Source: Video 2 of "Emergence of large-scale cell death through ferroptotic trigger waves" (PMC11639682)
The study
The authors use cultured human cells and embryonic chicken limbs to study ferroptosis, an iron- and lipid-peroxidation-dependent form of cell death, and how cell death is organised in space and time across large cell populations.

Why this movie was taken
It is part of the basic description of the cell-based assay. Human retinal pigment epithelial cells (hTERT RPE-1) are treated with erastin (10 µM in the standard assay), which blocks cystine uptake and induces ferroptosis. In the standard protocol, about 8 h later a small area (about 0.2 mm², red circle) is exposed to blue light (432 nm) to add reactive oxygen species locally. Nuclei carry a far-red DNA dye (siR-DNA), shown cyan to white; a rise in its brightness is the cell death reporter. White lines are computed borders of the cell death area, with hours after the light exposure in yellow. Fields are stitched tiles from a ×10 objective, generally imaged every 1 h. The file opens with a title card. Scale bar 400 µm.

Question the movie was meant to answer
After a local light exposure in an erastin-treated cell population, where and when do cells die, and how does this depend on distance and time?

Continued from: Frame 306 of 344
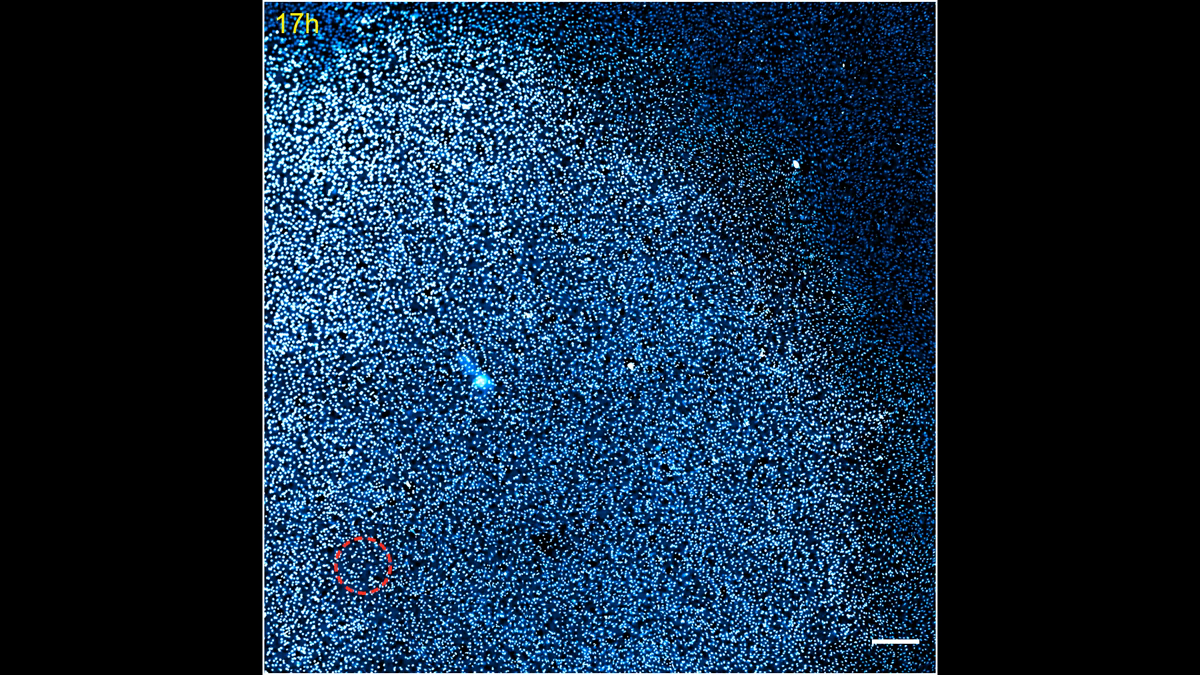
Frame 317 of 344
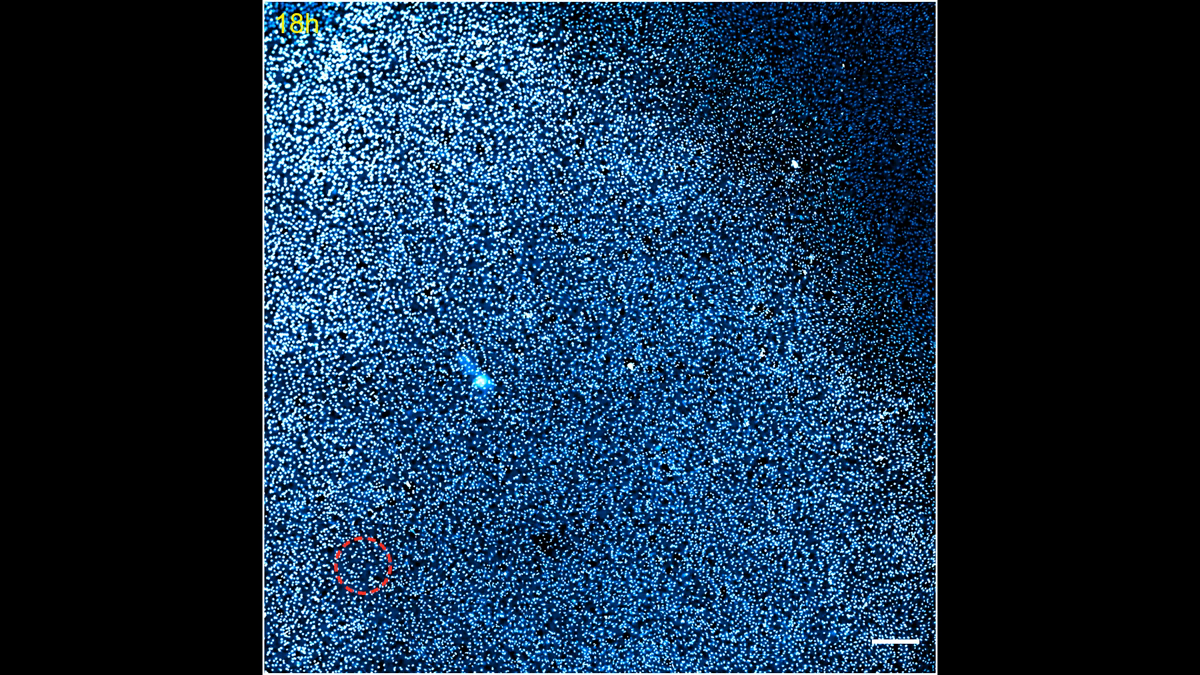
The death front keeps renewing itself in its last stretch of living RPE-1 cells. Between 17 and 18 h, siR-DNA brightening advances another 300–400 µm along the diagonal, to about 5.0–5.2 mm beyond the patch. That is close to the average pace since 5 h and bears out the title's 5 mm. The delayed pocket at the sparser corner is now mostly bright, with only a thin strip at its very tip still partly brightened, so those cells did not escape the signal.

Newly reached nuclei stand out as small, sharp points with little haze between them. The gaps between nuclei are almost as dark there as among the living cells ahead, and grow several-fold brighter over the next one to three hours behind the front. Nuclei therefore take up dye first and the haze follows. It may be DNA or stained material leaking from dead cells, although glow from the bright nuclei could add to it.

The remaining corner is still dim, probably 26 h into erastin, and an isolated bright body there was reached by the front without having started its own zone.

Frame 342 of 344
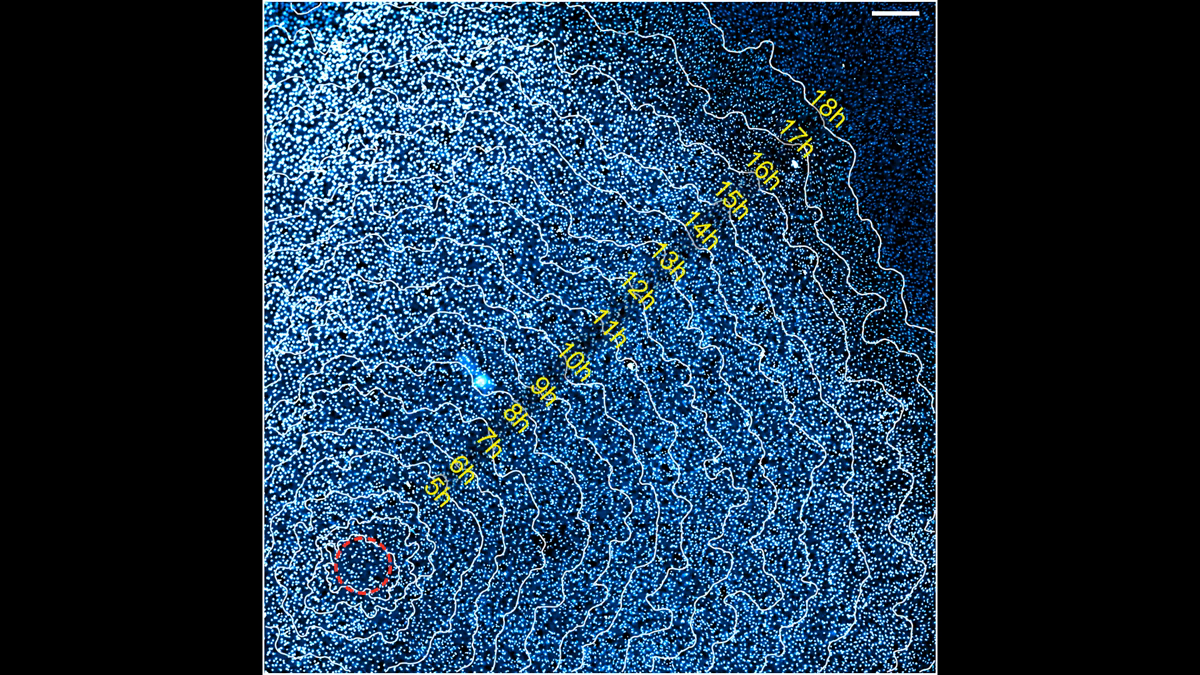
The RPE-1 population has not changed: this is still the 18 h image, now overlaid with the hourly borders of the death area, which turn it into a record of the wave's history. The borders nest around the illuminated patch and no second set of rings surrounds any isolated bright nucleus, so death across this sheet traces back to one start.

From 5 to 18 h the borders run about 335 µm apart on average, or 5.6 µm per minute, close to my earlier 320 µm per hour and to the roughly 5.5 µm per minute quoted for this system in a review (PMC13503882). The first few gaps are tighter, roughly 300 µm, and later ones average near 345 µm. Spacing from diffusion alone should shrink with distance. The early tightness makes the curvature effect plausible again, though gradual sensitisation by erastin would fit too.

Local bulges and lags do not grow without limit, as expected if neighbours share a renewed signal, probably lipid peroxidation and reactive oxygen species. Cells in the far corner remain dim, so what would stop the wave is unanswered.

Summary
Erastin deprives RPE-1 cells of cystine, so their glutathione-GPX4 defence against lipid peroxides should weaken. At light exposure (0 h) almost all cells were alive by siR-DNA. Nuclei in the patch brightened slightly at 1 h and strongly by 2 h. By 3 h death had reached cells outside the patch, and from about 5 h a front crossed the sheet at roughly 335 µm per hour (5.6 µm per minute). It lay about 2 mm beyond the patch at 9 h, 3.3 mm at 13 h and 5.0–5.2 mm at 18 h. Newly reached nuclei went from dim to bright over about two hours, as fully far away as near, while the cells themselves hardly moved. Each dying cell probably renews the signal through lipid peroxidation and reactive oxygen species, a trigger wave, though neither was imaged here. At the end, only the corner opposite the patch and a thin strip at the tip of the sparser corner remained dim.

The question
Death starts in the illuminated patch and reaches cells later in proportion to their distance, without fading or progressively slowing. The movie answers where and when clearly: frame 163 shows the start, frames 219 and 273 the steady advance, and frame 342 the nested, nearly evenly spaced hourly borders around one origin. This fits a self-renewing wave far better than diffusion from the patch. It answers the mechanism only partly, because it has no control of its own and siR-DNA reports death rather than its cause. Companion movies help: at 0.3 and 0.6 µM erastin, death stayed in and just around the lit patch for 7 h, whereas 1.25–10 µM let it spread, and fronts of lipid peroxidation and of cellular reactive oxygen species run ahead of nuclear brightening. What would stop this wave at full dose is not shown here.

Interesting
Isolated bright nuclei never started their own zones, although the front later passed through their neighbourhoods. If they were dying cells, ignition may need a minimum cluster. I am moderately sure, because their identity is unproven. Test: illuminate patches from one cell upward and find the smallest that launches a wave.

The front passes a cell about every 8 min, yet nuclei take around two hours to brighten. Cells probably transmit before nuclear death is complete. A companion movie supports this, with the lipid peroxidation front several hundred micrometres ahead of strong nuclear brightening. I am less sure how many cells ahead the signal reaches. Another companion movie shows fronts crossing cell-free gaps of 35 and 118 µm but not, within 6 h, 156 µm, so touching membranes are not strictly needed. Test: image a lipid peroxidation sensor with siR-DNA every few minutes on both sides of narrow gaps.

Early borders are slightly closer together than later ones. A tightly curved young front may travel more slowly, or longer cystine starvation may sensitise cells. I am unsure, given hourly sampling. Test: compare round and straight-line ignition at several erastin durations.

